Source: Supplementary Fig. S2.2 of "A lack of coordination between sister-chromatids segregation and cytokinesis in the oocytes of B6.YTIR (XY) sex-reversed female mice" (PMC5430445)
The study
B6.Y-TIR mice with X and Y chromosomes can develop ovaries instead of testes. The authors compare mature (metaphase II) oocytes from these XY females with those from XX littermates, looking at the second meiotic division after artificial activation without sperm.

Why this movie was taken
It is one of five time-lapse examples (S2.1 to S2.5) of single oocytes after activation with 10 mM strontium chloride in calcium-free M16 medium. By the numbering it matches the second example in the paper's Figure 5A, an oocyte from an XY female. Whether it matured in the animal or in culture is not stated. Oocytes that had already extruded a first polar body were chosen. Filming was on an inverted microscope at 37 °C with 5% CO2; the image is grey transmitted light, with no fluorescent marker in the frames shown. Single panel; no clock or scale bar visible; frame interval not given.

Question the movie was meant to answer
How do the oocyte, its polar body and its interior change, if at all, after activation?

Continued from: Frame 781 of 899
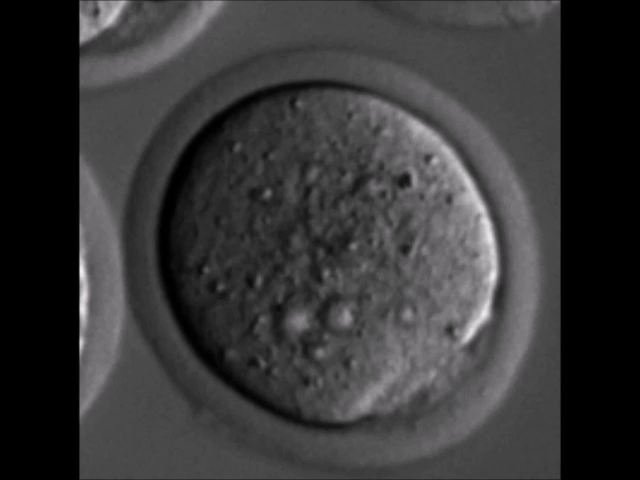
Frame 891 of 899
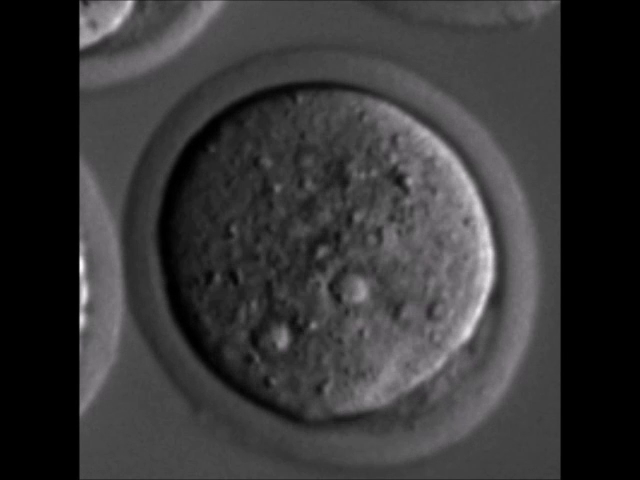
The egg rounds out its cortex beside the first polar body's remnant, hiding the band, but this again coincides with a sudden movement of its contents, so reabsorption is not shown. The sharp lip at the nicked shoulder softens and the band's inner border fades first. Late in the interval the egg's edge becomes one continuous curve in the same exposure in which the central inclusions jump away from this side; the zona and a neighbouring egg barely change. By the end the inclusions have shifted partly back, the edge is straighter, a corner marks the far shoulder, and a faint pale band lies inside it. A roll that hides the second polar body fits this return best, although fusion through a bridge remains possible. A thin granular remnant of the first polar body stays outside, against the zona.

The paired pale bodies move apart, roughly doubling their separation to about a quarter of the egg's diameter. One enlarges to about a tenth of the diameter and shifts inward, while the other drifts toward the cortex, so local flow probably carries them. Small spots appear in or over the larger one but do not persist. Another round body appears briefly. In mouse zygotes several small nucleolus precursor bodies normally appear in a pronucleus and fuse (PMC6101414); these bodies separate instead and no shared clear area encloses them. Vesicles, two small pronuclei or isolated nucleolus-like bodies cannot be told apart without a DNA label.

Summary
Strontium normally frees a mouse egg from metaphase II arrest: calcium oscillations destroy Emi2, APC/C becomes active, chromatids separate, an off-centre furrow cuts off a second polar body, and a pronucleus forms. Here, only changes in cell shape and cytoplasm are visible.

The egg starts round beside a plump first polar body (frame 1). By frame 11 the neighbouring cortex has flattened, and internal flow, brisk at first, slows by frame 111. A lobe has grown by frame 103, with a notch at one shoulder, while the first polar body is pressed flat and fades; its rim is lost by frame 131, leaving a granular remnant. By frame 149 the boundary looks continuous, with a thin lens that is probably a second polar body. This persists past frame 600, disappears near 635–653, returns as a fainter band, and is mostly hidden again by 873. Each loss coincides with a shift of the egg's contents away from it, so a roll of the egg explains them better than reabsorption. Paired pale bodies emerge between frames 653 and 771 and later separate. The file holds about 98 distinct images, each shown for about nine frames; the time between them is unknown, so durations cannot be given.

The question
The movie answers this partly. The egg responds after activation: its cortex flattens, a lobe forms beside the first polar body (frames 103–111), and a boundary cuts across its base (139–149). This probably shows second polar body formation, but complete separation is not shown, and late reabsorption can be neither shown nor excluded. The first polar body changes from a plump cell to a flattened, fading one and then a remnant (1, 111, 139), probably by degeneration. Inside, inclusions rearrange and round pale bodies appear (771–891), but no pronucleus is established. Chromatid segregation cannot be seen, and one XY egg without an XX comparison cannot reveal a sex-chromosome effect.

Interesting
The first polar body is lost while the second forms. Its rim fades steadily as the lobe presses on it, and the lobe thins as the rim disappears (frames 39–131). Another egg in this series (S2.3) also loses its first polar body to a granular remnant, so this may be ordinary degeneration rather than crushing. Confidence in degeneration is moderate; a membrane-integrity dye would test it.

The presumed second polar body may be retained or may rejoin the egg. Failed abscission would return a chromatid set and could make the egg diploid. Confidence in reabsorption is low, because the band returned after an earlier loss and a faint one is present at the end. Membrane and histone labels with z-stacks, plus dye transfer to detect an open bridge, would test this.

Two pale round bodies separate, and one reaches about a tenth of the egg's diameter (frame 891). In S2.3, by contrast, two sharply bounded, nucleolus-like bodies stay close together, with a clear area around them late on, as expected inside pronuclei. Here no such area appears and the bodies are unequal, but their shading does not require fluid vacuoles. Confidence in any identity is low; DNA and lamin staining, or an imported nuclear reporter, would distinguish them.

